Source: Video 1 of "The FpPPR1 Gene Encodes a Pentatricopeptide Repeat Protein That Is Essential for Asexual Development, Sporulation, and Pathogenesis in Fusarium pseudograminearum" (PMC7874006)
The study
The authors delete FpPPR1, a gene for a pentatricopeptide repeat protein, in the wheat pathogen Fusarium pseudograminearum (wild type WZ-8A), and test what the gene does and where its protein is found.

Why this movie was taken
It appears to belong to the protein localization work. The strain is probably the complemented deletion mutant, expressing FpPpr1 with GFP at its C-terminus from its native promoter. Green is FpPpr1-GFP; red is MitoTracker Red CMXRos, a dye for mitochondria (200 nM, 10 min at 37°C for conidia); yellow is where green and red coincide in the merged image. Single panel, live fluorescence microscopy, 17 frames; scale bar 5 µm. It is not stated whether the cell is a conidium or a hypha, whether the frames are a time series or a focus series, or the interval between them.

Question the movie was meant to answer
Where is the green signal in the cell relative to the red signal, and does either change across the frames?

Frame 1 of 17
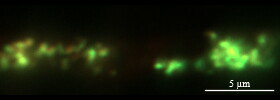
This fungal cell, a conidium or a hypha, carries FpPpr1-GFP, probably expressed from the gene's own promoter, and mitochondria loaded with MitoTracker. In yeast, the typical pentatricopeptide repeat proteins all serve mitochondrial gene expression, as RNA stability or translation factors (PMC7430664); such proteins are commonly made in the cytosol and imported by an N-terminal signal, which a C-terminal GFP would leave free. MitoTracker CMXRos enters mitochondria according to their membrane potential, so the pairing asks whether FpPpr1 resides in energized mitochondria.

FpPpr1 is already concentrated in small bodies and clumps rather than spread through the cytoplasm, as expected for an organelle protein. The bodies lie in a band about 3 µm wide, interrupted by a stretch of nearly 3 µm with only faint dye haze, which could hold a vacuole or nucleus, or organelles out of focus. MitoTracker marks bodies on both sides of this gap: the dense cluster holds about as much dye as the clump farthest from it on the other side, and the two bodies nearest the gap hold it too. The sides differ in GFP, which relative to dye is roughly 1.6 times stronger on the cluster's side, enough to make those bodies look like GFP alone in the merge. This suggests more FpPpr1 per mitochondrion there, rather than mitochondria short of dye or potential, unless GFP leaks into the dye channel. Mitochondrial residence is supported; one dim body between cluster and gap has only weak dye.

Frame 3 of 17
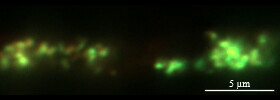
FpPpr1 stays in the same bodies over these frames, with no visible release into the cytoplasm or transfer between bodies. GFP hardly changes in the faint bodies or the bright ones, and MitoTracker drops by only about 3%. The bodies on both sides of the gap keep their positions and their balance: more even on one side, GFP-rich on the other, with dye under the GFP throughout the dense cluster. The slight changes in how sharply neighbouring bodies separate are no larger than frame-to-frame variation.

This stability argues against organelle movement between the two exposures, which should make the balance vary from frame to frame. A lasting difference in FpPpr1 content between the two sides seems more likely, since the dye is similar on both, although GFP leaking into the dye channel has not been excluded. Because the interval is unknown, the still bodies do not show that the mitochondria are anchored or inactive.

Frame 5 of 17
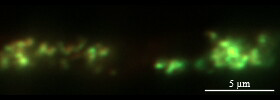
FpPpr1-GFP starts to fade, by roughly 13% across the field and in bodies on both sides of the gap, while its location does not change. MitoTracker dips by about 7%, most of it in the last frame. No body visibly moves, divides or fuses, and no diffuse cytoplasmic GFP appears.

Because bright and faint bodies dim together without GFP building up elsewhere, a cause acting on the whole field, such as bleaching or weaker illumination, is more likely than FpPpr1 being lost or redistributed. A focus shift would be expected to blur the bodies, and they stay equally sharp. Only the brightest core of the cluster seems spared, but its GFP is at the display ceiling and could fall without showing it.

The cluster contains several bright lobes around a dimmer patch, with dye in each lobe, so it is probably a group of closely packed mitochondria rather than one large organelle, although overlapping layers could look the same. The small dye dip is no evidence of lost potential, because CMXRos binds mitochondrial proteins covalently and stays after potential is lost (PMC11083894).

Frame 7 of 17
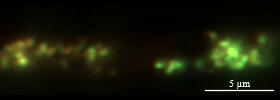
FpPpr1-GFP keeps fading in place, by a further 12% or so, while MitoTracker recovers part of its brief dip, so the balance drifts clearly toward the dye in bodies on both sides of the gap. Every body keeps its position and no GFP builds up in the cytoplasm.

GFP bleaching faster than the dye is the likeliest cause. A focus shift should weaken both signals and blur the bodies, yet the lobes stay distinct; degradation or export of FpPpr1 would have to act in all bodies at once and by the same fraction. One feature is odd for bleaching: the loss was smallest at the start, when it should be fastest, so a change in illumination may contribute.

The fade also tests the dye signal. GFP has lost almost a quarter of its brightness since the start, but the dye in the GFP-rich cluster has not fallen in step, so little of it can be GFP leaking through. MitoTracker really is present throughout the cluster and in the bodies nearest the gap, which makes those bodies mitochondria too; their GFP-rich look comes from more FpPpr1-GFP, not from missing dye.

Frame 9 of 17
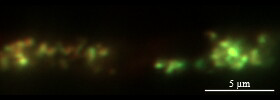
FpPpr1 stays in the same bodies, and its GFP fades more slowly now, by about 8%, while MitoTracker holds steady, so all bodies look slightly more dye-rich, clearly so in the body at the cluster's far end from the gap. No body moves, divides or fuses, and no cytoplasmic GFP pool builds up. A loss that slows with each step and takes a similar fraction from different bodies fits continued bleaching better than a regulated change in FpPpr1.

In the dense cluster, the lower lobes dim and separate more clearly, while the core keeps its place. This supports several packed mitochondria rather than one large organelle. The two bodies nearest the gap keep their dye as their GFP falls, so they too are shifting toward the dye.

With the same bodies in view through nine frames and none entering or leaving focus, a time series, or a focus series with very small steps, is more likely than a deep scan through the cell.

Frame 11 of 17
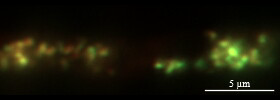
FpPpr1 stays in the same bodies, and GFP weakens by only about 6% more, on both sides of the gap. No body moves, divides or fuses, and no cytoplasmic GFP pool appears, so continued bleaching remains the simplest reading. The cluster's brightest core seems to dim least, but part of it is still at the display ceiling, so this does not show that FpPpr1 is better retained there.

As GFP weakens, several bodies in and around the cluster show a dye-rich edge facing the gap or one long side of the cell, with GFP stronger on the opposite edge. Separate compartments would be unlikely to line up this way in several bodies. The two signals are displaced by only about 0.1 µm, in much the same direction since the first frame, so a small channel offset probably explains these edges. It cannot explain why GFP is so much stronger relative to dye on this side of the gap than on the other.

The elongated body near the gap now looks mixed because its GFP has fallen; its dye has been there all along, at a level like that of bodies across the gap.

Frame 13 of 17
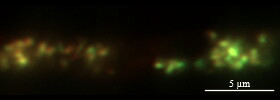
FpPpr1 stays in the same bodies, and the only trend is a further GFP loss of about 5% against steady MitoTracker. No body moves, divides or fuses, and no cytoplasmic GFP pool appears, so bleaching in place still fits best.

The lower lobes of the dense cluster and the small body nearest the gap look more mixed, like the elongated body beside it. Their dye has not increased; falling GFP simply lets the merge show it. This fits FpPpr1 and the dye sharing these mitochondria from the start. The dim body between them and the cluster is different: a weak dye peak sits under its GFP, but it barely rises above the surrounding haze. It could be a mitochondrion with little dye, one lying out of focus, or another site of FpPpr1-GFP.

The cluster's core still seems to dim least, with part of it at the display ceiling, so that steadiness is not evidence that FpPpr1 is better retained there. The dye-rich edges keep the same orientation, as a fixed channel offset would predict.

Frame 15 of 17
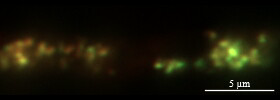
FpPpr1 stays in the same bodies, and the system barely changes: no body moves, divides or fuses, and no cytoplasmic GFP pool appears. GFP drops by about 4%, more in the cluster lobe toward its far end from the gap, which now looks a little more mixed. MitoTracker holds steady on the other side of the gap as well, so the slight dimming of bodies there is loss of GFP, not of dye. Fading in place still fits better than FpPpr1 leaving the organelles.

The small lobe just below the cluster's core and the dim body between the cluster and the gap still look GFP-rich, but their dye differs. The lobe lies in strong dye signal, some of it perhaps spread from the core, and its balance is close to that of other GFP-rich bodies, so it is probably a mitochondrion like its neighbours. The dim body has only weak dye. It could be a mitochondrion that took up little dye or lies out of focus, or another site of FpPpr1-GFP; the movie cannot separate these.

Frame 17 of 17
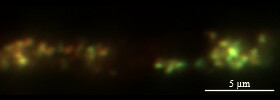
FpPpr1 ends the movie in the bodies where it began. Over this last interval its GFP dims by about 5% against steady MitoTracker, with no body moving, dividing or fusing and no cytoplasmic pool appearing. The cluster lobe toward its far end from the gap now shows a dye-rich edge on the same long side of the cell as other bodies, which fits bleaching that uncovers a fixed channel offset better than FpPpr1 moving within a mitochondrion. The lobes beside the core still curve around a dim patch, either as packed mitochondria or as one bent one.

Across all frames GFP loses about 43% and the dye about 5%. Nearly every body loses a similar share of its GFP, whichever side of the gap it lies on, so the fade comes from a cause common to the whole field rather than from selective loss of FpPpr1. FpPpr1-GFP overlaps MitoTracker in almost all bodies, supporting a mainly mitochondrial location. The dim body between cluster and gap keeps only weak dye, so a second site is not excluded. The movie cannot show whether FpPpr1 lies inside mitochondria or on their surface, or what it does there.

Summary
FpPpr1-GFP, probably made from the gene's own promoter, lies in discrete organelles, almost all of which also hold MitoTracker. In yeast, the typical pentatricopeptide repeat proteins all serve mitochondrial gene expression (PMC7430664), so this location fits such a role, but the movie does not test it. From frame 1, MitoTracker is similarly strong on both sides of a nearly signal-free gap, while GFP relative to dye is about 1.6 times stronger on one side, in a dense cluster and smaller bodies. Through frame 17 no distinct body visibly moves, divides or fuses, and no cytoplasmic GFP pool appears. GFP is steady to frame 3, fades fastest over frames 4–7, then more slowly, losing about 43% by frame 17; MitoTracker loses about 5%. The organelles therefore look more dye-rich, and the cluster resolves into lobes around a compact bright core. Nearly all bodies lose a similar share of GFP and stay sharp, so photobleaching is the simplest cause and a focus change is unlikely; the early plateau leaves room for an illumination change. Times can be given only as frame numbers because the interval is unknown, so stillness says little about mitochondrial dynamics.

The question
The movie answers largely. FpPpr1-GFP overlaps MitoTracker in almost all bodies on both sides of the gap, from frame 1 onward, supporting a mainly mitochondrial location. The dye does not fall with the GFP, so leakage of GFP into the dye channel is small. The merge hides this overlap early, where strong GFP dominates the cluster and the bodies near the gap. The exception is the dim body between cluster and gap, whose dye is weak throughout. A channel offset of about 0.1 µm probably explains the dye-rich edges. Neither signal changes place; only their balance shifts toward MitoTracker. Whether FpPpr1 lies inside mitochondria or on their surface remains unresolved, and without an untagged strain autofluorescence is not excluded.

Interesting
1. Organelles differ in GFP-to-MitoTracker ratio across the gap. The dye is similar on both sides, so a difference in FpPpr1 content is more likely than one in membrane potential, perhaps between compartments if the gap contains a septum. The difference is clear, its cause uncertain. A matrix-targeted red protein and a wall stain would test this.

2. The cluster's core seems to stay bright as its neighbours fade. Its GFP is clipped at the display ceiling in early frames, and its less saturated rim fades about as fast as other bodies after frame 9, so special retention of FpPpr1 is unlikely. The core is also the dye-brightest part of the cluster, so it is probably a dense or stacked group of mitochondria; an autofluorescent body is possible. Unsaturated separate channels and an untagged strain would help.

3. The mitochondria look mostly like short bodies rather than a tubular network, though in early frames FpPpr1-GFP traces a thin wavy strand about 2 µm long on the side opposite the cluster. Its continuity flickers and it becomes too faint to follow, so no breakage can be claimed. Punctate and short rod mitochondria are normal in hyphae of the related F. graminearum (PMC11355928), so this may be their usual form; fragmentation from staining at 37°C or illumination, or limited resolution, could also contribute. Cells with a genetically encoded mitochondrial marker, imaged before and after 37°C treatment, would separate these.

